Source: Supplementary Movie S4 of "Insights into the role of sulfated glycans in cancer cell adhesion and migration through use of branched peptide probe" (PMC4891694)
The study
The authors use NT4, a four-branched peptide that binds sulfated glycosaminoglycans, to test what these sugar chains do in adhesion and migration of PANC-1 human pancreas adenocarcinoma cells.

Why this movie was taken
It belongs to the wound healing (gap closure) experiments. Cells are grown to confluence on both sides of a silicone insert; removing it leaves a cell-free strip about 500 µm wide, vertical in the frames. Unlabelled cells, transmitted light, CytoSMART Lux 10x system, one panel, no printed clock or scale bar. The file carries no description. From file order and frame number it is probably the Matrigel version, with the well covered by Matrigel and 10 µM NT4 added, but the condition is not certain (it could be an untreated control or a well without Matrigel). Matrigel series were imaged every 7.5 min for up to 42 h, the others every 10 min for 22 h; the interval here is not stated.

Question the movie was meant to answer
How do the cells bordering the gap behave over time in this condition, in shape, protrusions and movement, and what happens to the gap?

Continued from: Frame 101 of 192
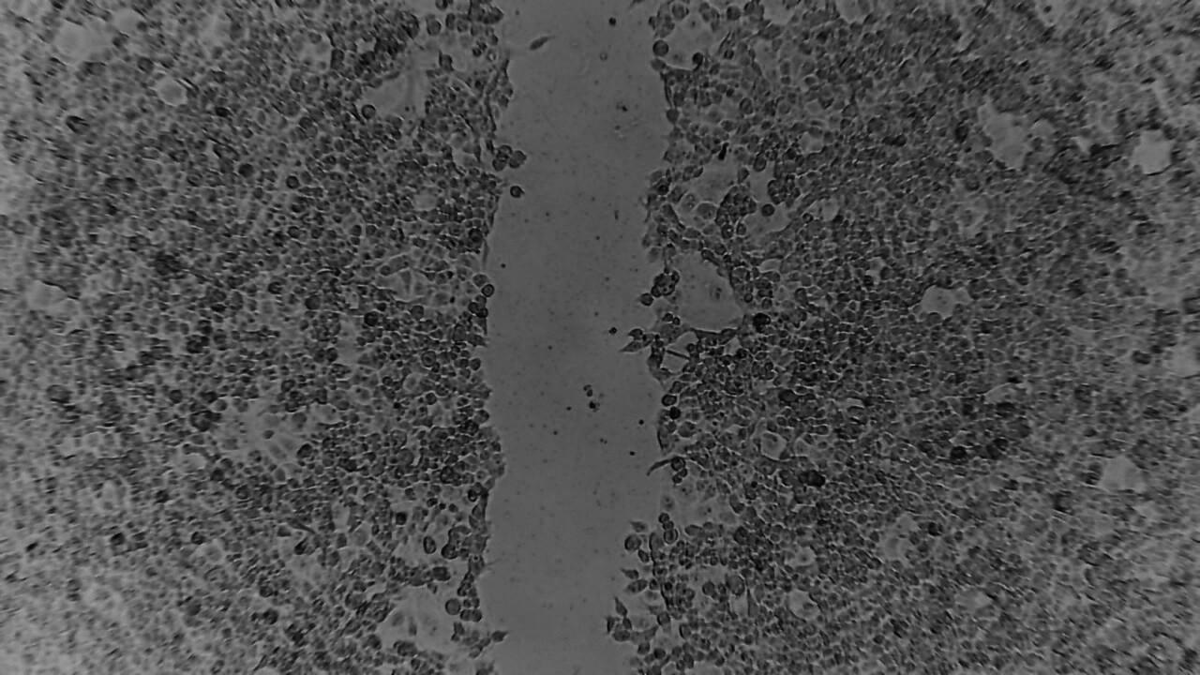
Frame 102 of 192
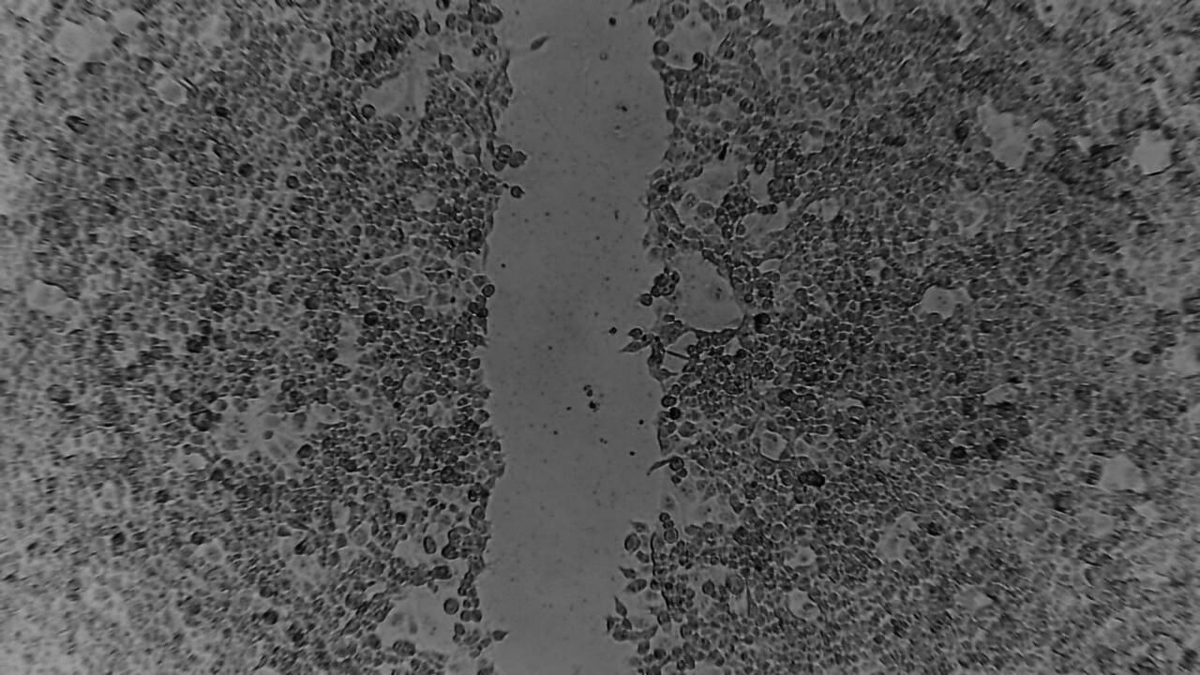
A rounded body in the right-hand sheet has split in two, probably a division, so the layer may still be proliferating while its borders stall. Beside the dark clump at a pale opening behind the right border, one smooth, round cell becomes two smaller bodies touching side by side within this single interval, about 7.5 to 10 minutes. That fits cytokinesis, in which an actomyosin ring pinches the cell in two. However, this cell had already sat round in the same place for at least seven hours, far longer than an ordinary mitosis, so it was delayed, loosely attached or dying. Chromosomes are not visible, and fragmentation remains possible; respreading of both bodies would support division.

At the left edge, a small dark body or process now appears between the border and the detached round cell. A neighbour may be reaching toward it, but one frame cannot show a stable contact.

The upper-left escapee, the projecting group and the curved spindle lower on the right all hold their ground. Neither sheet advances measurably, so a possible new cell behind the edge has not yet translated into gap closure.

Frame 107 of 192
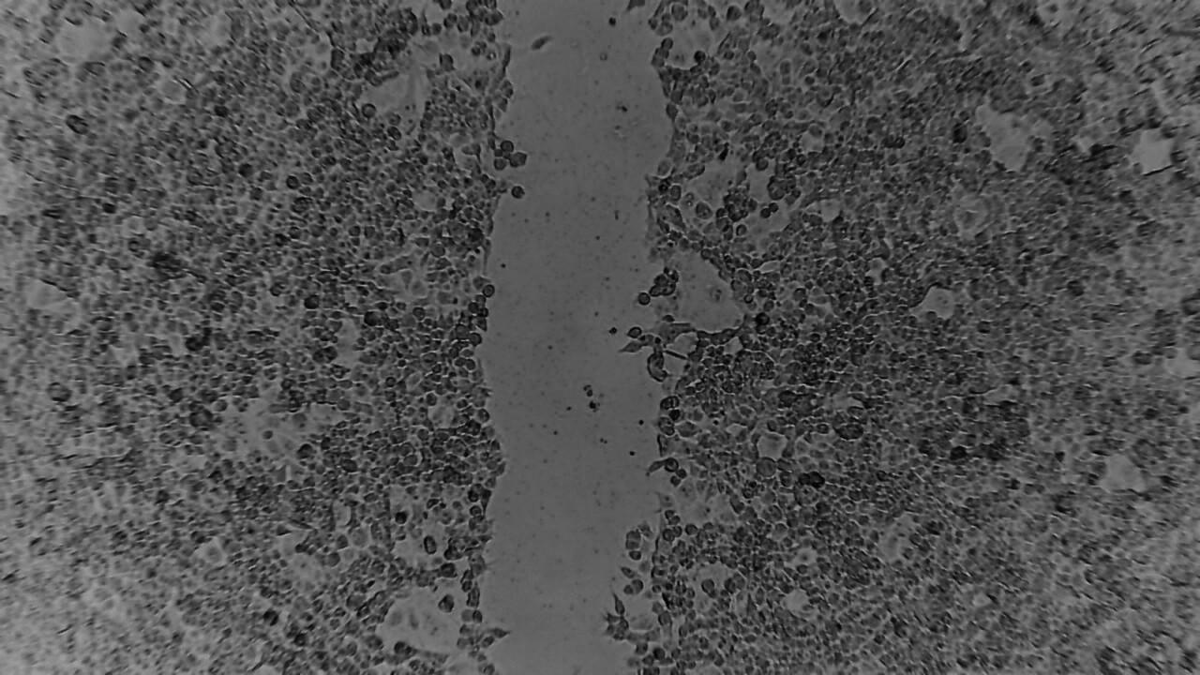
The border cells are still reshaping with little travel: over five intervals, roughly 40 to 50 minutes, neither sheet gains measurable ground. The upper-left escapee keeps its position but shortens from a spindle into a compact oval. A faint tail still runs from it to the border, so contraction outweighs protrusion without its link to the sheet being lost. Unlike the first escapee, it has not been pulled back.

Off the right border near mid-height, the foremost cell stays pointed and anchored, while a follower thickens into a curved, hooked body behind it. The curved spindle farther down keeps its tip fixed while the rounded body at its root moves about half a cell width toward it. That cell is probably drawing its rear up to an anchored front, a slow form of progress.

On the left, the round cell remains unspread, and the possible neighbour's contact with it is still unclear. The two bodies behind the right border stay rounded side by side, leaving that division unconfirmed. The dense layer deeper in the right sheet shows no flow toward the gap.

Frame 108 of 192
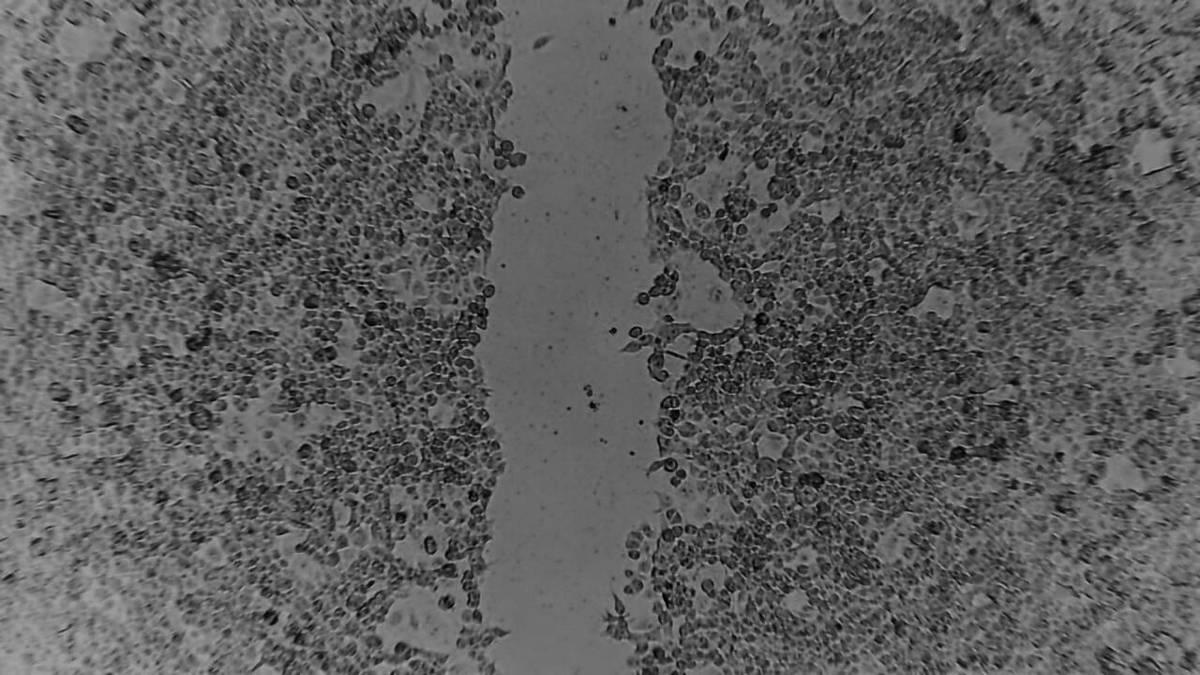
The border cells are still holding position: over this one interval of about 7.5 to 10 minutes, neither sheet gains ground and the gap keeps its width. Off the right border near mid-height, the foremost cell stays pointed and its follower stays hooked, so both probably remain anchored without the balance of front adhesion and rear release needed to travel. The upper-left escapee also keeps the ground it gained, with no renewed forward burst.

The clearest possible change is in the lower right clump, where a small tapered cell at the front looks shorter and rounder. It may have drawn in its ends as weak adhesions gave way to cortical tension, but one frame cannot show whether this lasts. Deeper in the right sheet, cell outlines differ mainly in sharpness, so they give no evidence of flow toward the gap or of the suspected daughters respreading.

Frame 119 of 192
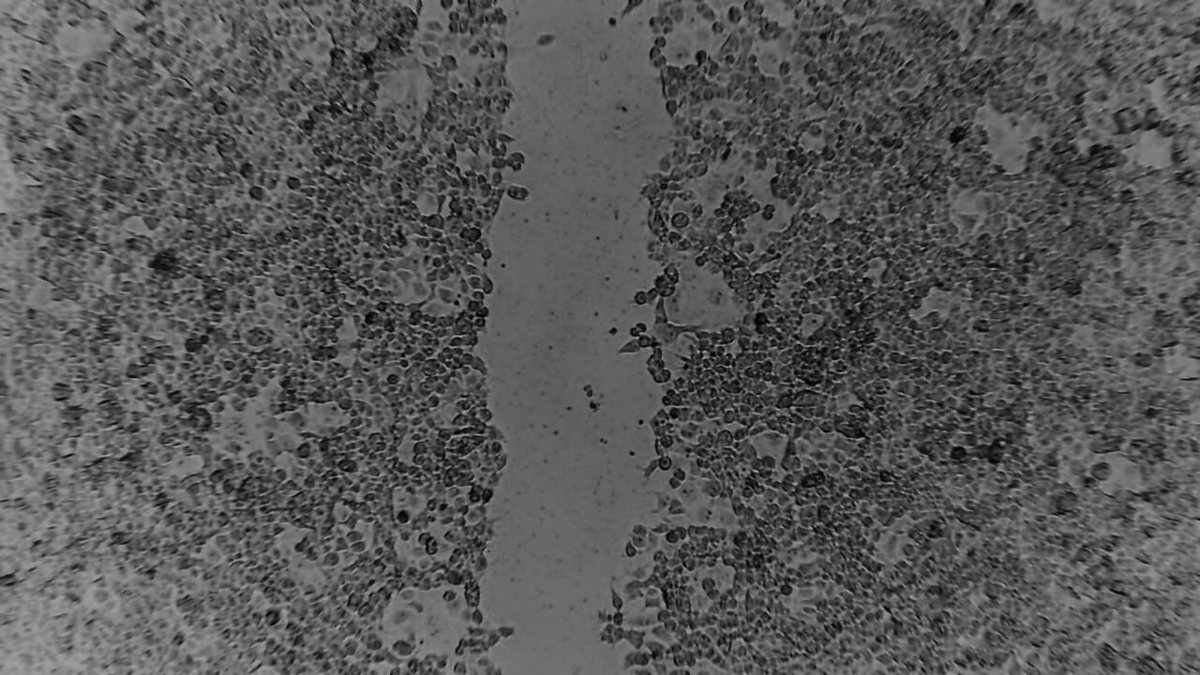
Cells at the borders are reaching for one another more than crossing the gap. Over 11 intervals, about 1.5 to 2 hours, a left-border cell extends to the detached round cell, spreads onto it and then lets go of the sheet, so two cells now sit together off the edge. Detached cells thus draw followers, as happened earlier on the right, but neither then travels inward.

The upper-left escapee stays compact and almost in place, with its faint tail to the border. On the lower right border, the curved spindle shortens because its rounded body is drawn toward its fixed tip, which now shows fine branches; the rear has caught up, but the front has gained little. Off the right border near mid-height, the foremost cell remains pointed while its followers round up.

Deep in the right sheet, neighbours encroach on a pale area that shows paired dark spots, probably the nucleus of one very flat cell, so they may be crowding that cell more than filling a hole. Beside another pale area, a cell becomes rounder and darker, which could be mitotic rounding or loss of adhesion. The gap stays nearly as wide.

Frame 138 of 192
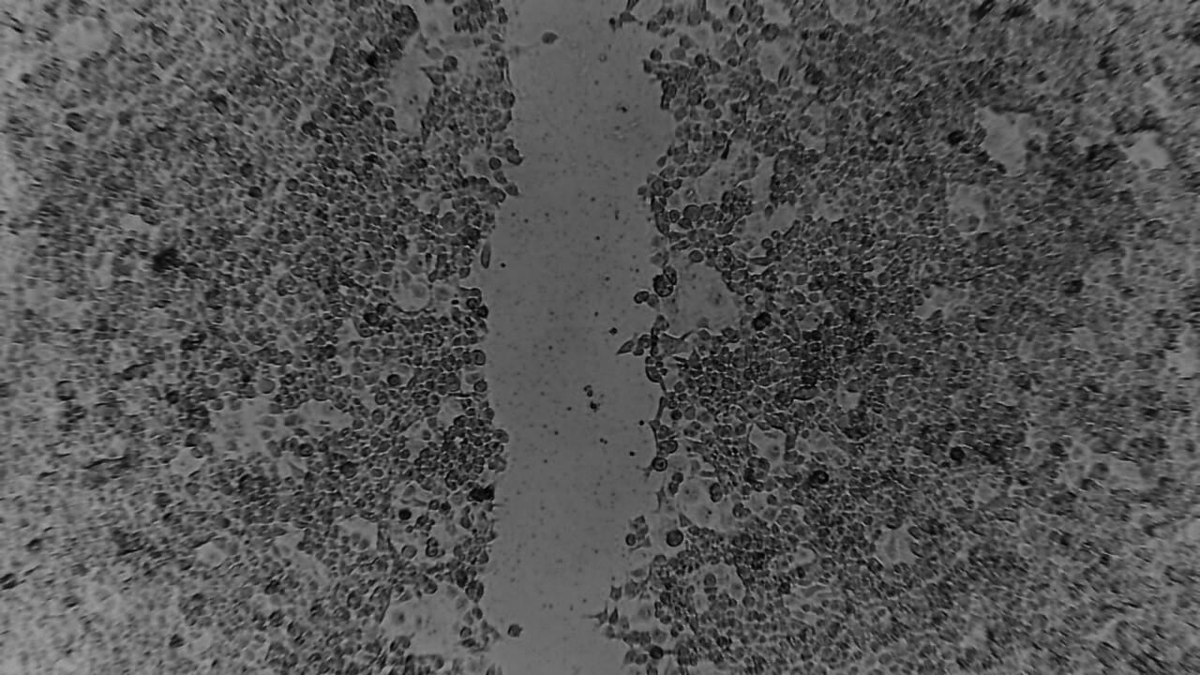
A flat cell behind the upper right border divides during this period, so the layer is still proliferating while its edges exchange loose cells, over 19 intervals or about 2.5 to 3 hours. The cell pulls in its broad margins, rounds within two or three frames, splits into two about half an hour later, and both daughters then flatten. Rounding and respreading therefore still work here, which argues against a general loss of adhesion.

Near the top of the strip, an elongated cell stretches across from beside the right border until it reaches a round body anchored there since the start, and branches on contact. On the left, the two cells off the edge are drawn back toward it, and the outer one now tapers. Near the lower end of this border, a tapered cell rounds early, stays tethered by a thin neck for a while, then stands free, probably losing its grip more than migrating.

The upper-left escapee remains compact and stationary, its tail now broadening at the border. The mid-height group gains no ground. Deep in the right sheet, one pale area shrinks further, while the dark, rounded cell beside the other persists without dividing. The gap narrows only slightly.

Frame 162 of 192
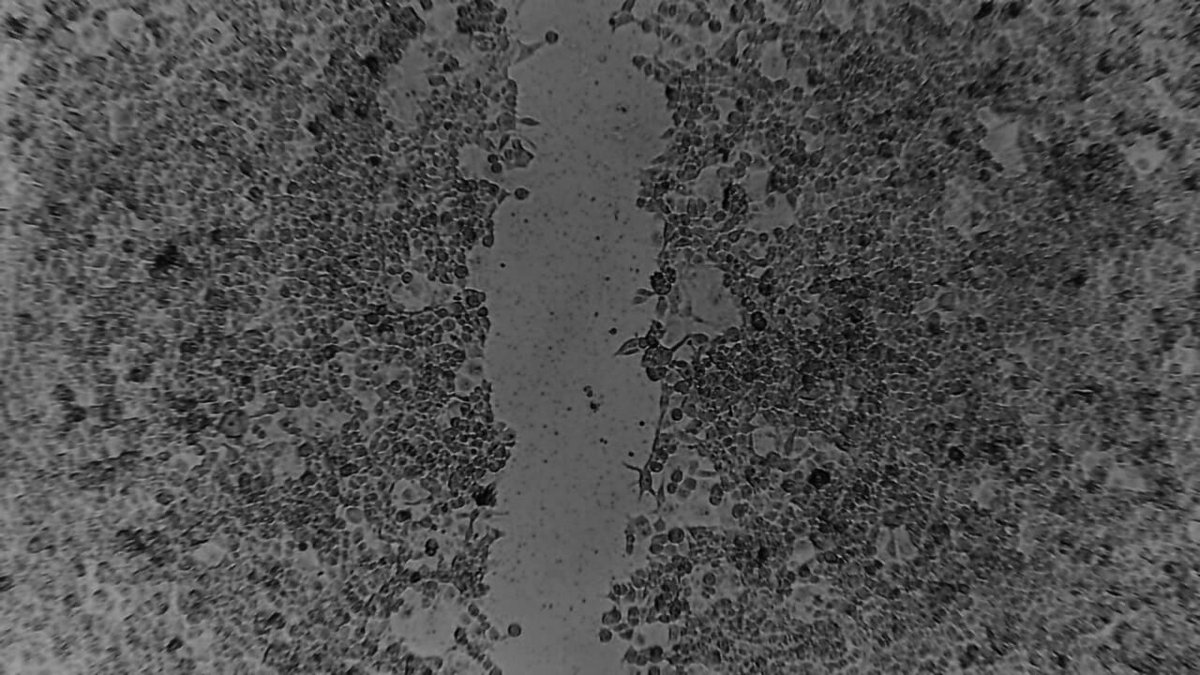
A large, flat cell deep in the left sheet lets go of its spread area and rounds up. Over 24 intervals, about 3 to 4 hours, part of a pale patch sharpens into a broad disc around the middle of the interval, then contracts into a smaller, darker round body, while neighbours crowd into the freed space. Cortical tension probably outweighed adhesion; no division is visible. Behind the lower right border, by contrast, a flat cell rounds, splits after about an hour and leaves two daughters that flatten, an ordinary division.

The borders still probe. Low on the right, a branched cell reaches into the gap for over two hours, then withdraws, leaving rounded cells. Farther up, the cell with the forked front spreads its rounded body into that fork and gains about a cell width, while a slender neighbour stretches along the edge behind it. Near the top, branched cells briefly bridge the anchored round body and the right border. At the upper left, new points appear, and a flat cell body fills the escapee's tail, so a follower is probably spreading out along it. The gap stays open.

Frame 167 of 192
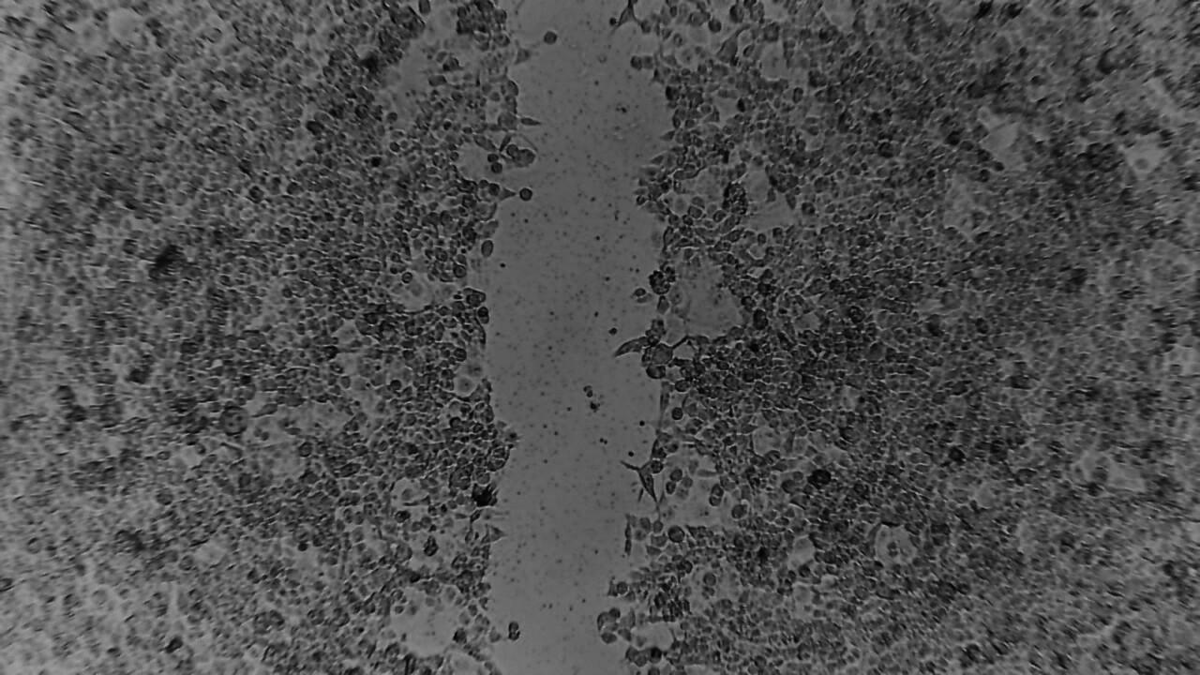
Two cells divide within these five intervals, about 40 to 50 minutes, while the borders hold. The detached cell near the lower end of the left border becomes perfectly spherical, then pinches abruptly into two lobes. It rounded away from the sheet and had not spread again, so division here does not need a spread cell. Deep in the right sheet, a narrow body in a pale, folded, fan-like area rounds up and splits at almost the same time, while the pale area around it stays. Chromosomes are not visible, but smooth rounding followed by equal splitting fits mitosis in both.

Low on the right, the forked cell lengthens along the edge with its front in place, and the slender strand behind it thins. The mid-height leader narrows in place. At the upper left, the flat cell in the escapee's tail keeps the escapee linked to the border. The rounded cell deep in the left sheet keeps its shape, with dark spots inside but no cleavage, so mitosis remains unconfirmed there. Neither division moves an edge, and the gap does not measurably narrow.

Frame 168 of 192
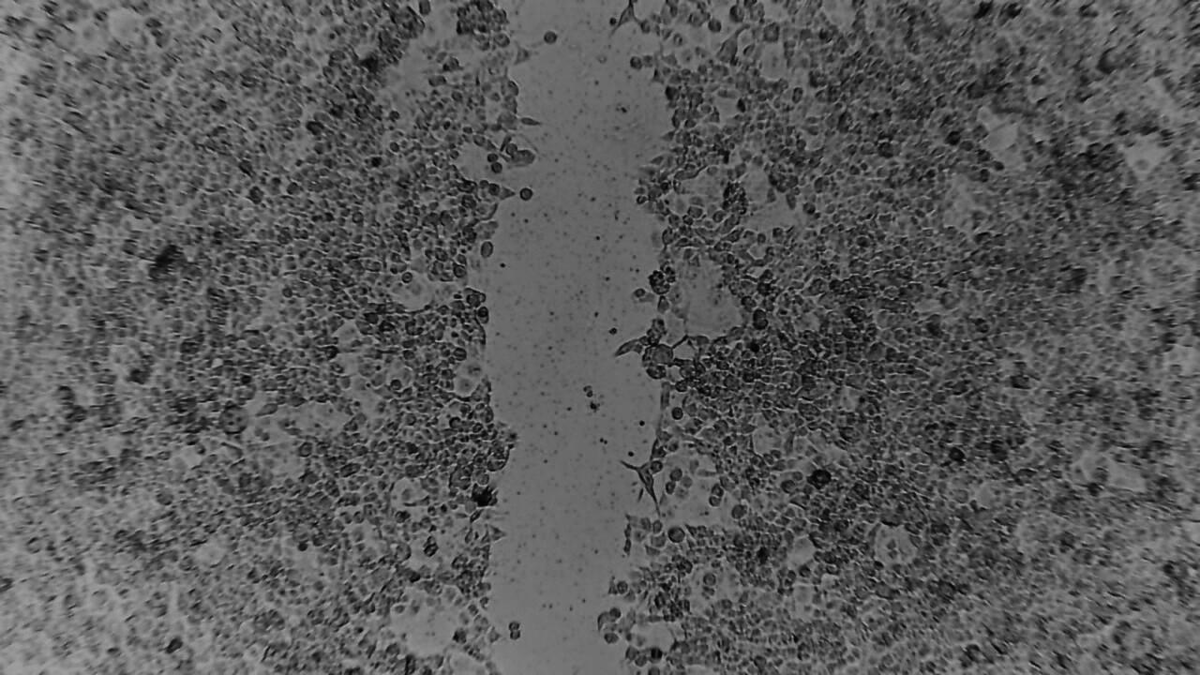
The border cells stay anchored and the gap does not measurably narrow over this single interval, about 7.5 to 10 minutes. Near the lower end of the left border, the cell that has just cleaved now shows two clear lobes of similar size, pressed together with a furrow between them, as expected late in cytokinesis. The small pair in the right sheet likewise remains side by side. Neither pair has begun to respread, which usually takes longer than this.

Off the right border near mid-height, the leader keeps its tip in the same place while its body looks slightly broader and more angular. Its front adhesion probably still holds while the cortex behind it shifts. The large follower keeps its process back into the sheet, so the group still grips its neighbours as well as the strip. The forked cell lower down also holds its front. The large pale area behind the mid-height group keeps its outline; a faint nucleus inside suggests that it is one very flat cell, which would explain why neighbours do not fill it.

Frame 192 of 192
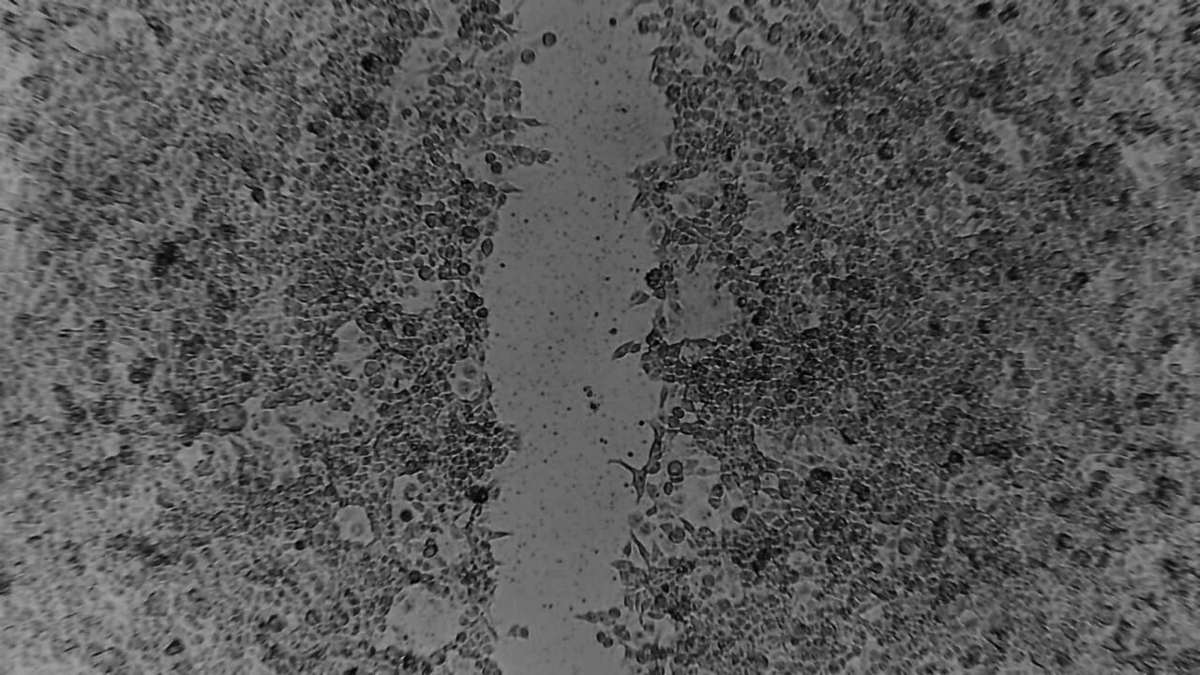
By the end the border cells have become more pointed, and some have regrouped, but neither sheet has crossed the gap. Over 24 intervals, about 3 to 4 hours, the upper-left escapee stays round at the site it reached long before, and the flat cell between it and the border now rounds up beside it. Lower on this border, other cells round into a short file projecting from the edge, and a loose round cell is drawn back by the neighbour that reached it. New points appear low on both borders, so actin-driven protrusion persists. The forked cell extends its front process by about a cell width, whereas the mid-height leader shortens and its large follower is no longer distinct.

The two daughters near the lower left border stay joined and barely spread. The large flat cell behind the mid-height group keeps its area. The rounded cell deeper in the left sheet still shows no cleavage, making ordinary mitosis unlikely.

Protrusion therefore outlasts productive travel, probably because grip is unstable or matrix resists movement; this movie alone cannot show NT4's contribution.

